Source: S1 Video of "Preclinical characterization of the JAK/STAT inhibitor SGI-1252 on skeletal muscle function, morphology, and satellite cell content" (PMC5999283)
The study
The authors give the oral JAK/STAT inhibitor SGI-1252 to healthy mice and examine their calf muscles. They also treat cultured human primary myoblasts with it to test what it does to proliferation and myogenic differentiation.

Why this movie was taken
It is the vehicle control, without SGI-1252, of a 12-day culture experiment; a companion movie shows cells given 500 nM SGI-1252. The myoblasts came from a thigh muscle (vastus lateralis) biopsy of a healthy 32-year-old man and were sorted for CD56; a few other cell types may remain. The figure legend says growth and differentiation medium were used; when the medium was switched in this movie is not stated. Single panel, greyscale, no fluorescent marker, filmed with a Lonza CytoSMART system. Images were taken every 15 min for 12 days, but the file has about 476 distinct frames, so the time per frame and the exact span shown are unsure. No clock or scale bar.

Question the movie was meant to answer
Without the drug, how do the cells' appearance and their coverage of the plate change, if at all, during the culture?

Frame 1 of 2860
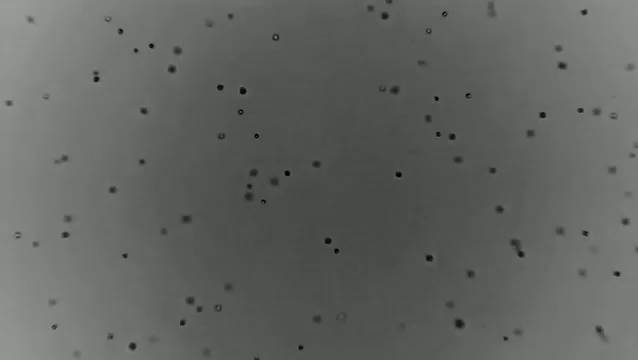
These are human primary myoblasts, the progeny of satellite cells, the stem cells that repair adult muscle. In culture, such cells normally settle, grip the substrate through integrins, spread into spindles, migrate and divide. When growth factors are withdrawn or cells crowd, they can leave the cell cycle, switch on myogenin, align and fuse into multinucleated myotubes. From other work, JAK/STAT signalling acts on both arms: JAK1–STAT1/STAT3 favours proliferation and holds back early differentiation, while JAK2 with STAT2/STAT3 has been linked to differentiation. This culture receives vehicle only, so it shows how far the cells get with that pathway uninhibited, the baseline for the companion movie with SGI-1252.

At this moment the cells look freshly seeded and have hardly begun to attach. Nearly all are round, with no lamellipodia or spindle shape, as expected when dissociation has removed their adhesions and cortical actomyosin tension rounds them up. Some are sharp and others blurred, so they probably lie at different heights, some still sinking through the medium. They are sparse and mostly solitary, with a few touching pairs that could be clumps or chance overlaps. Most of the plate is bare, leaving ample room to spread and multiply. Roundness alone cannot separate viable cells from dead ones; attachment will.

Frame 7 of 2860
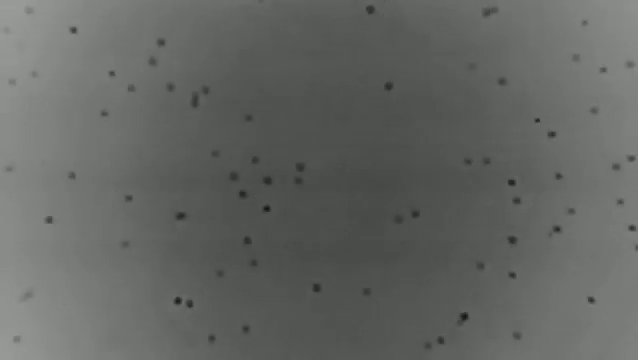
The myoblasts are still settling, and few if any have gripped the plate firmly. Most cells cannot be matched to their earlier positions, yet they remain round, with no lamellipodia or tails. Crawling needs spread, polarised adhesions, so passive carriage by medium currents or handling of the plate explains this reshuffling better than migration. A few near the centre-left may have shifted only slightly, perhaps because they had already reached the bottom, but their identity is uncertain.

The earlier mix of crisp, ring-like and very blurred cells has given way to a more uniform soft appearance. That fits cells collecting at a similar depth as they sink, although a focus change could contribute. Somewhat fewer cells are visible, which drift out of view could explain without any death. Integrin contacts may be starting to form, but no spreading shows it yet, and coverage has not begun to rise.

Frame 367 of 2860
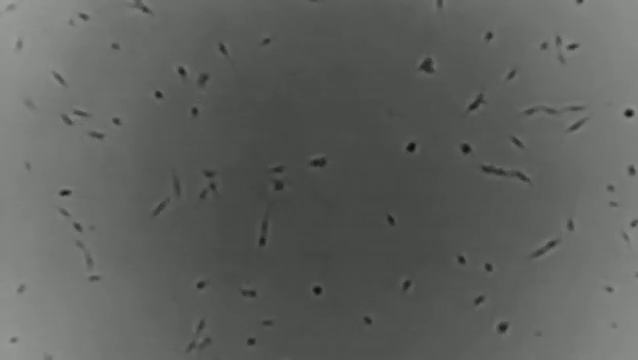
The myoblasts have attached and become polarised, migrating cells, which shows that most were viable. The first ovals and short spindles appeared early in the interval, and by about its midpoint most cells were elongated. Integrin adhesions probably now anchor actomyosin, which stretches the cell along one axis. The spindles keep changing position and direction while one round cell low in the centre stays exactly in place, so this is crawling, unlike the earlier passive drift. That cell has never spread and is probably dead or otherwise inactive.

Proliferation has begun late in the interval: at the lower right, one cell stays a dense ball, becomes two-lobed as expected in cytokinesis, then separates into two compact cells that remain apart. Nearby, a short spindle rounds up and is soon replaced by two cells, probably another division. The remaining compact cells could be dividing, poorly spread or dying. Cell number stays flat until the second half and has risen by roughly a quarter at the end, and most of the plate is still bare. Some spindles now lie end to end, but these chains look like contacts or overlaps and give no evidence of fusion.

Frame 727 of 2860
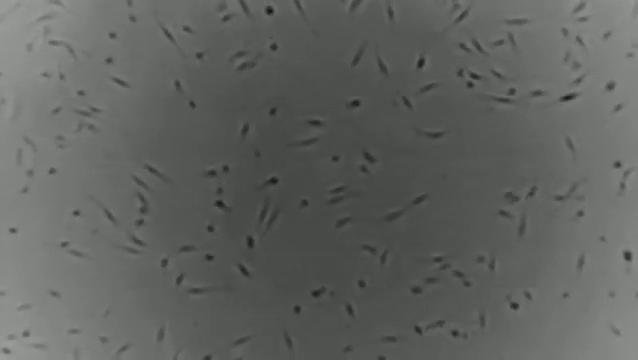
The myoblasts are now clearly expanding as a population: roughly twice as many cells occupy the field, and the increase is gradual and spread across it. Net immigration from one side would not readily give that pattern, so division is the best explanation, although late attachment could add some cells. Individual divisions can be followed. At the lower left, a short spindle darkens and thickens, then leaves two cells end to end that draw apart. Below it, a long spindle retracts into a dense ball, becomes two-lobed and gives way to two paler compact cells. Loosened adhesions and a tense actomyosin cortex probably produce the rounding, so many of the dark, short-lived compact cells elsewhere are probably mitotic too.

The cells remain motile, and their contacts are temporary. The long chain on the right at the start broke up, and later chains there also gave way mostly to separate spindles. This strengthens the earlier reading that chains are contacts, not fused myotubes. Neighbours share a direction only locally, and much of the plate is still bare, so crowding probably has yet to restrain growth or promote differentiation.

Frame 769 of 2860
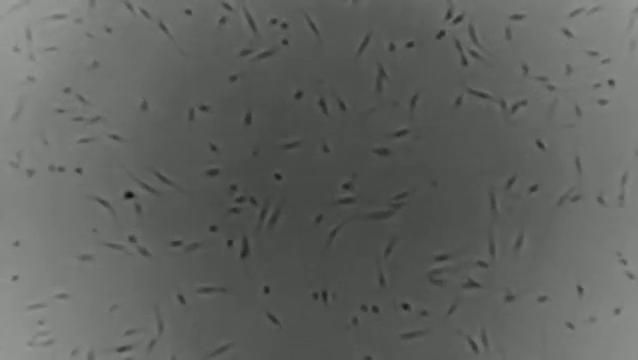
The myoblasts go on dividing, and several mitoses run close together at the upper right. There a spindle contracts and darkens, rounds into a dense ball, becomes two-lobed as expected in cytokinesis, then is replaced by paler cells that spread and move apart. A neighbour to its left follows a similar course and leaves two compact cells side by side. The whole sequence takes only a few successive images, fitting a brief mitosis in which cells loosen their adhesions, stiffen their actomyosin cortex and then reattach. This again supports the reading of short-lived dark cells as mitotic; a newly dense cell at centre-left may be another.

Several smaller compact cells at the right elongate into short spindles, so compactness there was a reversible state, not death. Spindles still crawl and meet end to end, but fusion is not evident. Coverage has barely changed over this short interval, and ample bare plate remains for continued proliferation.

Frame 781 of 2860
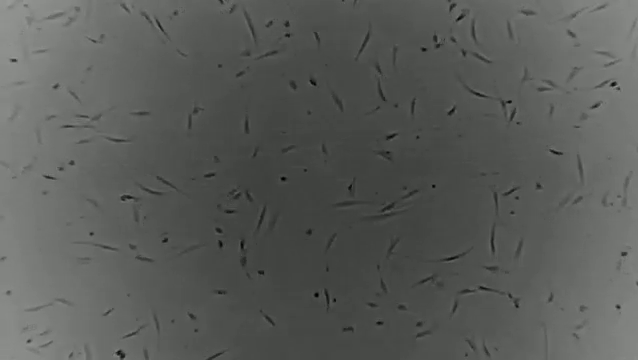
The dense cell at centre-left has completed a division, confirming the earlier suspicion: its ball becomes two-lobed, as expected in cytokinesis, then loses its compact outline and flattens into elongated, paler shapes. The daughters are probably rebuilding integrin adhesions as cortical tension relaxes. To its upper left, one of three compact cells stretches into a short spindle while its neighbours stay compact, again showing that compactness can be reversible.

Spindles look thinner and longer nearly everywhere, but this appears together with sharper focus, so it is not evidence of a culture-wide switch to differentiation. Many small dark specks also become visible; better focus, debris or dying cells could explain them, and handling or a medium change is possible but unproven.

At the lower right, spindles now form an end-to-end arc, with no sign of fusion. Coverage is essentially unchanged, so these cells still have room to proliferate.

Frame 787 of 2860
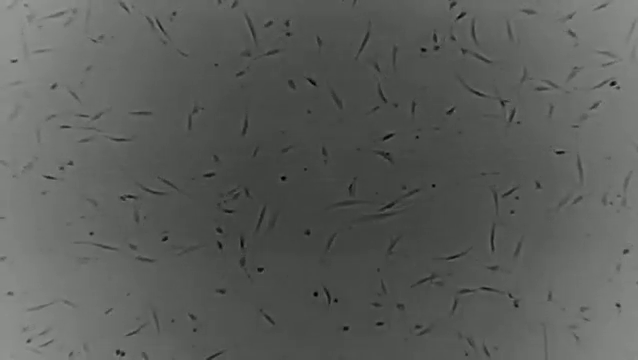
The myoblasts remain in their proliferative, motile phase, and only small changes occur over this brief interval. Near the bottom, just right of centre, an irregular, slightly elongated cell contracts into a dense ball. This could be mitotic rounding, in which the cell loosens its adhesions while its actomyosin cortex stiffens, but detachment before death would look the same until it divides or respreads. At the centre-left, two close, pale cells, possibly the recent daughters, draw out into slimmer, roughly parallel shapes, as expected if they are rebuilding adhesions and regaining polarity. Above the centre, a compact cell also stretches into a short spindle, so spreading and rounding continue side by side.

Most spindles move only slightly. The end-to-end arc at the lower right persists, but its segments still look like separate cells, and contact this brief says nothing about fusion. Coverage is unchanged, and no shift towards differentiation is visible.

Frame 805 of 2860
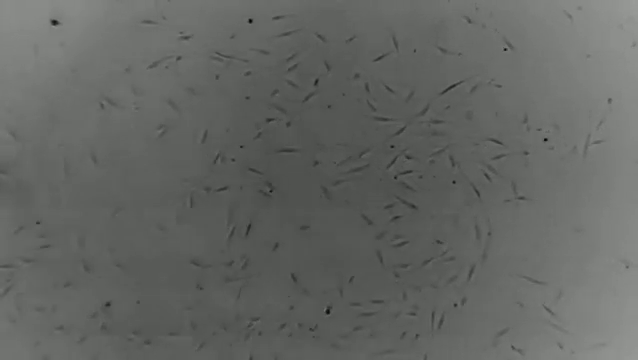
The myoblasts still look like separate, dividing-stage spindles, but this is mostly a neighbouring patch of the culture. In a single step cells from the former lower-left edge, including a close dark pair, reappear at the upper right in the same relative positions, while nearly all the others are new. Crawling cannot do that, so the plate or camera was moved by most of a field, perhaps during a medium change. The shared cells stayed attached. Whether differentiation medium was added cannot be told.

In this patch the cells are unevenly spread: denser right of centre, where neighbours line up in loose arcs, and sparse to the left. Local division and contact guidance between neighbours could produce this, but its history was not seen, so the higher density is not growth. A dark, two-lobed body above the centre gives way to paler, separate cells, probably a division. Another dark body near the bottom vanishes within a few images, and might have been a loose cell or debris. The fading of cells at the left looks like focus, not loss. I see no fusion or myotubes.

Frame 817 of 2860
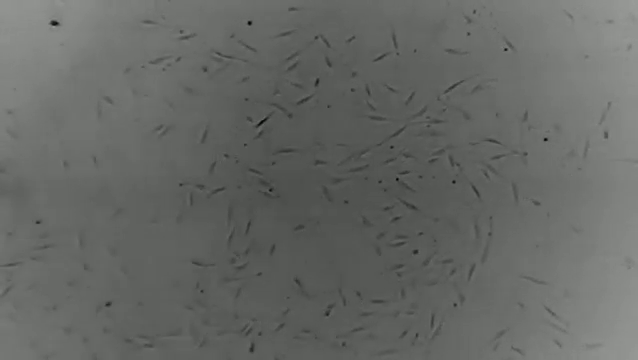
The myoblasts keep cycling between spread and compact states, and with the view steady again most can be matched to their earlier positions. Near the bottom centre, the dense ball loses its compact outline and gives way to a slimmer, elongated shape. It is respreading, possibly after mitosis, though two daughters cannot be clearly separated. Within the dense ring right of centre, a dark, round body appears late in the interval; it could be a cell rounding for division, but a dying or loose cell would look the same so far. Above and left of centre, a spindle becomes markedly darker and stays elongated, perhaps because it has thickened as its actomyosin contracts.

Several spindles through the centre come into line end to end, forming a longer diagonal chain. Contact guidance probably helps, but separate segments remain and earlier chains broke up, so this is not evidence of fusion. Coverage is essentially unchanged, and the sparse left side still leaves room for growth.

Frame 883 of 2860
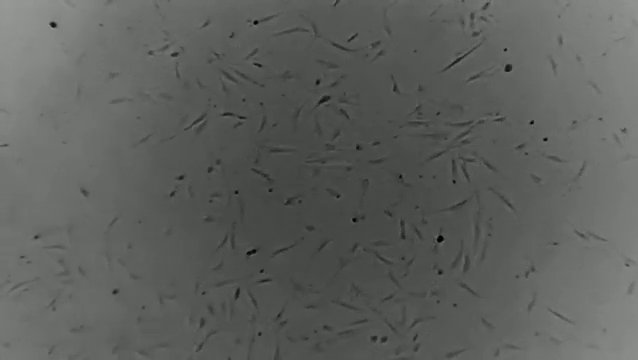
The myoblasts are dividing in a burst, with more mitoses under way at once than in the earlier notes. At centre-left, a compact cell condenses into a dense ball, becomes two-lobed, then leaves two separate compact cells: rounding, cytokinesis and the start of respreading. A two-lobed body at the upper left follows a similar course. Later, several more balls and doublets appear across the crowded centre, and near the bottom one doublet separates into a side-by-side pair.

This shows that many cells were passing through G2 and M together and had not left the cell cycle. Fresh growth factors, if growth medium was renewed around the earlier jump in view, could have contributed, but partial synchrony or chance would look similar. Several small dark bodies elsewhere stay put without dividing, and are probably dead cells or debris.

New daughters make the centre slightly more crowded, while bare plate remains, especially on the left. Spindles keep rearranging, with no evident fusion.

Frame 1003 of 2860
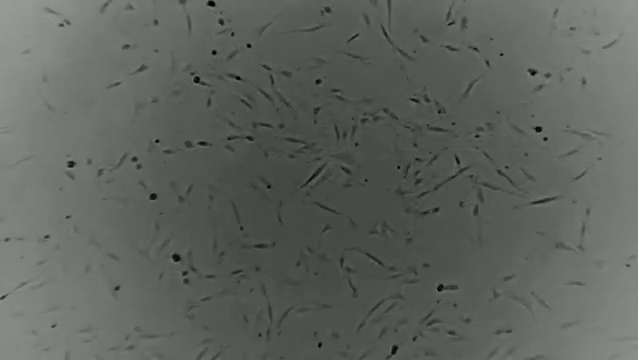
The myoblasts keep proliferating: the burst in my last note does not subside, so it now looks like part of sustained, staggered division that grows busier late in the interval. Dense balls and doublets turn up at different places across the field throughout, and most are gone from those spots soon after, as expected if cells enter mitosis at different times. Their number holds fairly level at first, then climbs towards the end to nearly twice its starting value.

The sparse left side is now being colonised. There, a dark doublet appears low down and soon gives way to paler, elongated cells. Above it, a compact cell is followed by a side-by-side pair, then by two separate cells, one of them stretched: probably a division with respreading. More short spindles and compact cells later occupy this upper part, so local division and crawling from the denser centre probably both contribute. One small dark body below never moves or spreads, and is probably dead or debris.

Coverage rises modestly. Around the right-centre, spindles regroup into new diagonal alignments, but they remain separate, with no myotubes evident.

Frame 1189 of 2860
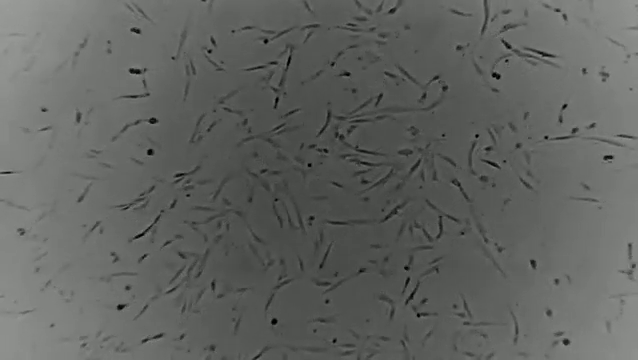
The myoblasts reach a peak of division and then return mostly to the spread, elongated state. Dense balls and doublets go on multiplying from the end of the last interval and are commonest about an eighth to a quarter of the way through this one, when many balls can be seen turning into doublets and then separate cells. A row of doublets above and left of centre later gives way to paler, elongated cells, as expected if daughters re-form adhesions. Dense bodies then ease by about a fifth while spindles become more numerous, so mitosis is probably adding cells. Division is therefore continuous but uneven: it has built up gradually and eased only partly, which suggests weak synchrony. Shape cannot tell whether the easing is a gap between cycles or the start of cell-cycle exit.

Spindles now look longer and occupy the gap left of centre that was nearly bare early in the interval, probably through crawling as well as local division. Neighbours form local arcs and parallel groups, consistent with contact guidance, but have no common direction. Coverage rises clearly, though the margins stay sparse. Some long, curved lines near the centre could be end-to-end cells; without resolved nuclei, fusion is not shown.

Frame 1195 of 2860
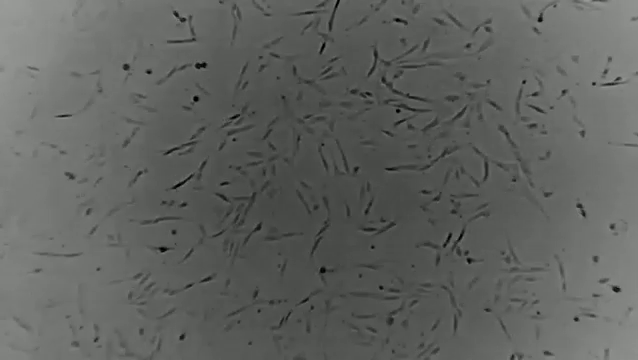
The myoblasts stay firmly attached, and division continues at a few sites. Nearly the whole population moves together while neighbours keep their relative positions. That is movement of the plate or camera, not coordinated migration, and a medium change could have caused it, though nothing shows one. Several dense balls keep their places among the spindles, so they are probably still adherent, not floating.

At the upper left, a ball at the end of an elongated cell becomes two-lobed, as expected in cytokinesis. To its left, a short, dark cell is apparently replaced by a round body, possibly rounding for mitosis. In the lower left, a dense, one-tailed cell now tapers at both ends, probably rebuilding adhesions and spreading, though no division is seen.

Most spindles change little. The cells newly visible along the lower edge entered with the shifted view, so they do not count as growth. Coverage of the shared area is essentially unchanged, and fusion is not evident.

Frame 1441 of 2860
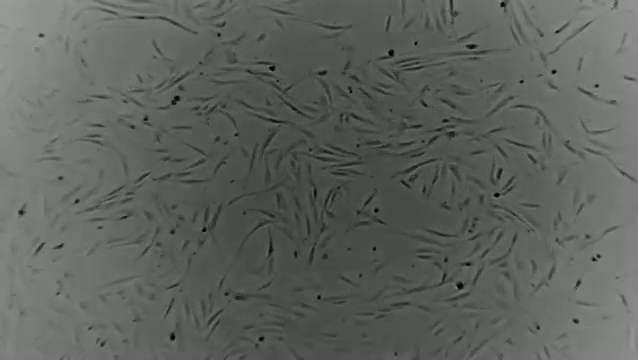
The myoblasts are increasing in number and, as they crowd, organising into local streams, while division slows. Coverage rises gradually, with longer, slimmer spindles filling much of the centre and spreading into the left side. Dense balls and occasional doublets still turn up at new places among the spindles and are mostly gone from there later, but they become about a third or more fewer although the cells are more numerous, so roughly half as large a share is rounded at any time. Continued, staggered mitosis argues against general cell-cycle exit, one of the options I left open after the last peak; a lengthening cycle, partial exit as neighbours touch, or used-up growth factors could each explain the slowing. Some balls may be dead cells.

Below the centre, a parallel group forms early and persists although its members shift. At the upper right, a band of long cells keeps its direction throughout, while beneath it spindles rearrange into fans and arcs. Alignment therefore now outlasts individual contacts, probably because neighbours steer one another as they crawl. Direction still differs between patches, and bare gaps remain.

Alignment and elongation can precede fusion, but crowded proliferating myoblasts also show them. Most cells still look like separate spindles, with no clear myotubes.

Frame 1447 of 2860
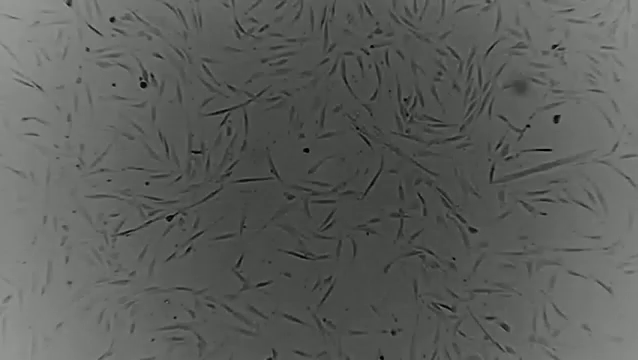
The myoblasts are probably being seen in another patch of the culture, so this step says little about what any cell has just done. Nearly every spindle is replaced at once and the streams followed so far are gone, far faster than crawling allows. The plate or camera probably moved again; a medium change is possible, but a switch to differentiation medium cannot be inferred.

The cells here are in a similar state: mostly separate, slender spindles, with dense balls that could be mitotic, dying or loose. Many spindles lie in arcs and fans, some curving around barer areas, so local alignment without a common direction is not peculiar to the previous patch. Contact guidance probably produces it.

At the right, an unusually long, straight, pale body could be an early myotube, but a large single cell or closely packed spindles would look alike without resolved nuclei. The dark line at the left, with a dense body on it, may be cells end to end. Fusion remains unproven, and density here cannot be compared with earlier coverage as growth.

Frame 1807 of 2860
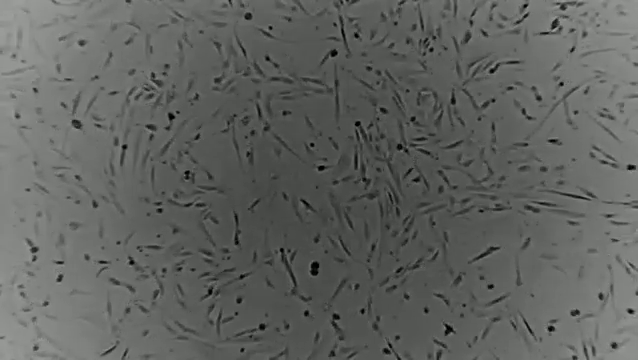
The myoblasts shift from a culture of mostly long spindles to a mixture of spindles, short compact cells and dense balls, in the strongest wave of division so far. The view moves again at the very start, by about half a field: the dark line with a dense body on it and its neighbours reappear in place, but the long pale body I raised as a possible myotube leaves the view, so its fate is unknown. From then on the view is steady. Balls and doublets increase from early in the interval, reach several times their starting number about five-sixths of the way through, and are still abundant at the end. Many balls become doublets and then close pairs within a few images, so division is the main cause, with small daughters that have yet to elongate. Fresh growth factors, if medium was renewed around the moves, could have contributed, but none is shown. Weakened adhesion, stress or death could add some rounded cells, because the culture has not yet settled back into mostly long spindles.

Cell bodies are more numerous, and coverage rises by nearly half even though many are short. Arcs and groups that stay in view break up, while nearly parallel cells form a band at the right, so alignment is being remodelled, not lost. The slender bodies now at the right do not establish fusion.

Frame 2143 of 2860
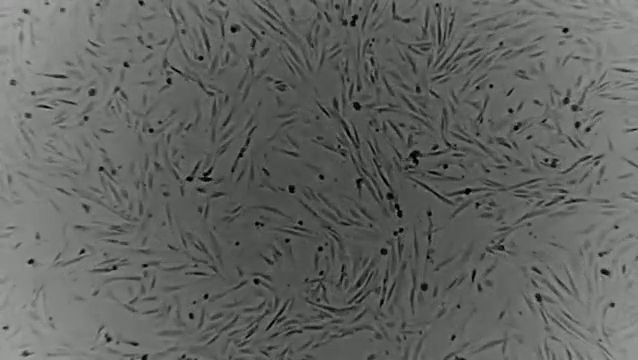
The myoblasts have come through the compact phase: long spindles are again predominant, more numerous and organised into larger streams. Short cells are still common early on, then largely give way by about the middle of the interval to elongated cells, while coverage rises across the centre and into the left side. Dense balls thin out too, but only by about a fifth, and remain common among the spindles. The respreading favours the division wave over widespread stress or death, although some dense bodies may still be dying cells.

From then on, alignment spreads. A stream runs down right of centre, a fan at the upper right persists, and spindles curve around a barer central area in a loose swirl. Elongated cells that crawl and collide probably turn one another parallel, so crowding extends local order without giving one common direction.

New dense bodies appear late among the spindles at the right, possibly mitotic, so general cell-cycle exit is not evident. Gaps remain, and the streams still resolve into separate tapered cells, with no clear myotubes.

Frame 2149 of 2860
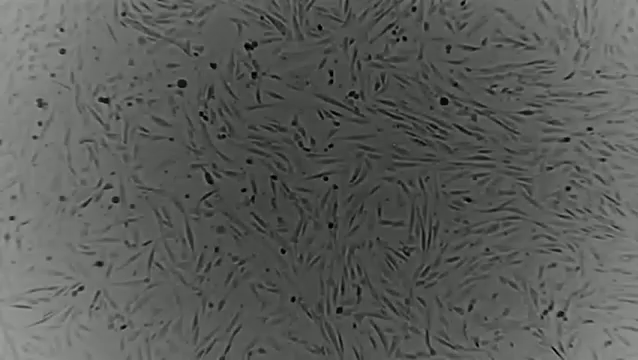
The myoblasts are still mostly separate, locally aligned spindles, and their organisation survives a disturbance that moved the plate or camera. The upper half of the earlier patch now lies in the lower half of the view: the fan, the upright parallel group beside it and several dense bodies reappear in nearly the same relative positions. The swirl and its barer centre have left the view, so they have not been shown to break up. Adhesions evidently held, and a medium change remains possible but unproven.

Just before the shift, dense balls appear near the fan and at the upper left, while one lower down loses its round outline. These changes are fast enough for mitotic rounding and respreading, but no division is seen.

The newly exposed area holds a broad stream that meets the upright group almost at right angles. Contact guidance probably orders each domain separately, leaving abrupt boundaries. The added cells are not growth, and no myotubes are evident.

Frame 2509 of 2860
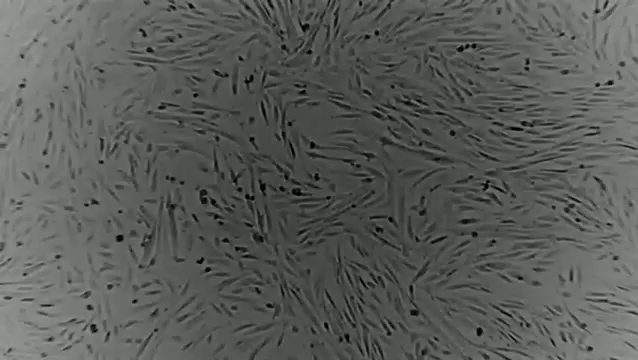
The myoblasts are approaching confluence in much of the centre and right, and crowding is merging their small alignment domains into broader streams. Coverage rises gradually, including in the sparser left side, where slender spindles become more numerous. At the right, loosely ordered cells close ranks into a dense, nearly parallel band. The fan below the centre thickens, and another forms at the top. The upright group right of centre dwindles late on while its surroundings fill, so domains are still being remodelled, probably as crawling cells collide and turn.

Dense balls and doublets keep appearing at new places, and most are gone from there by the next view, so mitosis probably continues. They become commoner across the whole field, most noticeably left of centre, and more of them than before stay put. A short row of balls at the upper right is one that persists longer, and may be dying or loosely attached cells.

A long diagonal strand crosses the right band at the end. It could be cells end to end or an early myotube; without resolved nuclei, fusion remains unproven, and most cells are clearly separate.

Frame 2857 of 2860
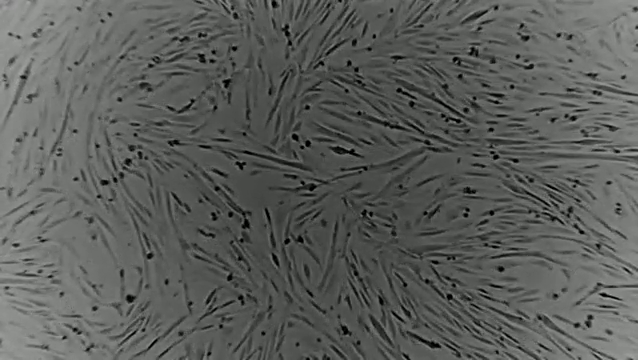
The myoblasts end the movie as a crowded, locally aligned sheet, and a few may be starting to form myotubes. At the right, long, nearly parallel bodies, several times the length of a typical spindle, appear about midway through the interval and persist to the end. The diagonal strand in my last note was soon lost, so it was probably a passing contact; these longer-lived bodies are better candidates for early fusion. Cells closely apposed end to end would look similar, and neither nuclei nor membrane merging is resolved.

Below them, an oblique bundle forms early and remains although its members shift, so contact guidance probably keeps it ordered. Slender cells fill more of the left side and some bare pockets remain, but overall coverage now rises only slightly, as expected near confluence.

Dense bodies become more numerous, mostly at the right. Some come and go as mitotic cells would, but brief ones do not increase, so part of the build-up is probably cells that stay rounded and may be dying or loosely attached. Without the drug, then, round, sparse cells became a dense, aligned population, mostly still separate spindles, with no widespread fusion evident.

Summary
Human myoblasts anchor to the plate, polarise, crawl and divide; crowding then brings neighbours into alignment, a possible prelude to fusion. At frame 1 the cells are round, sparse and mostly solitary. By frame 367 most have become motile spindles, probably through integrin adhesions and actomyosin tension, and the first divisions can be followed from about frame 280. By frame 727 they have roughly doubled in number, as single cells round up, become two-lobed and give way to spreading daughters. Division then continues unevenly: it builds up from about frame 850 to a peak near 1050–1080, slows towards 1441, and peaks again, much more strongly, near 1730–1780. Local streams persist by frame 1441. After the compact phase, spindles predominate again by frame 2143, and the streams broaden towards confluence by 2509, after which coverage nearly levels off. At frame 2857 the cells form a dense sheet of locally aligned domains with some gaps. A few long bodies at the right could be early myotubes, but widespread fusion is not evident. Frame numbers cannot be converted reliably to days.

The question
Without the drug, appearance and coverage both change greatly. Round, scattered cells (frame 1) become separate spindles on a mostly bare plate (781), multiply and begin to fill gaps (1003–1189), form arcs and fans (1447), and end as a crowded, aligned population (2857). The movie answers this clearly in qualitative terms. It answers only partly how fast coverage rose, because the view moves, between frames 787 and 805, near 1195, twice around 1447, and near 2149, and the time scale is uncertain. Rises within steady stretches, such as 1195–1441, 1451–2143 and 2149–2509, support real growth. Differentiation stays unresolved, and any effect of SGI-1252 requires the companion movie.

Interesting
1. Mitoses seem to come in two broad waves, each peaking roughly 265–300 frames after the view had moved (near 791 and 1451). Medium renewal during handling could have restarted growth; the companion movie is disturbed at nearly the same frames around 1446 and 2149, as shared handling would produce. No comparable peak clearly follows the other moves, and partial synchrony would look similar. I am fairly sure that the number of dividing cells varies, but unsure why. FUCCI reporters or EdU pulses, with logged medium changes, would test it.

2. Alignment domains meet abruptly, one stream almost at right angles to another (2149), and spindles swirl around a barer area (2143). Contact guidance could order each patch separately, and boundaries might limit fusion. I am confident of the local order, but its effect on fusion is a guess. Orientation maps, micropatterned plates and fusion counts inside domains and at boundaries would test it.

3. Long bodies persist at the right while dense bodies accumulate there (2509–2857), although short-lived ones do not increase. A few cells may be fusing while others stay rounded and die; I have low confidence in either part. Live nuclear dye, membranes labelled in two colours, myosin heavy chain staining and a caspase reporter would separate myotubes, end-to-end cells, mitosis and apoptosis.

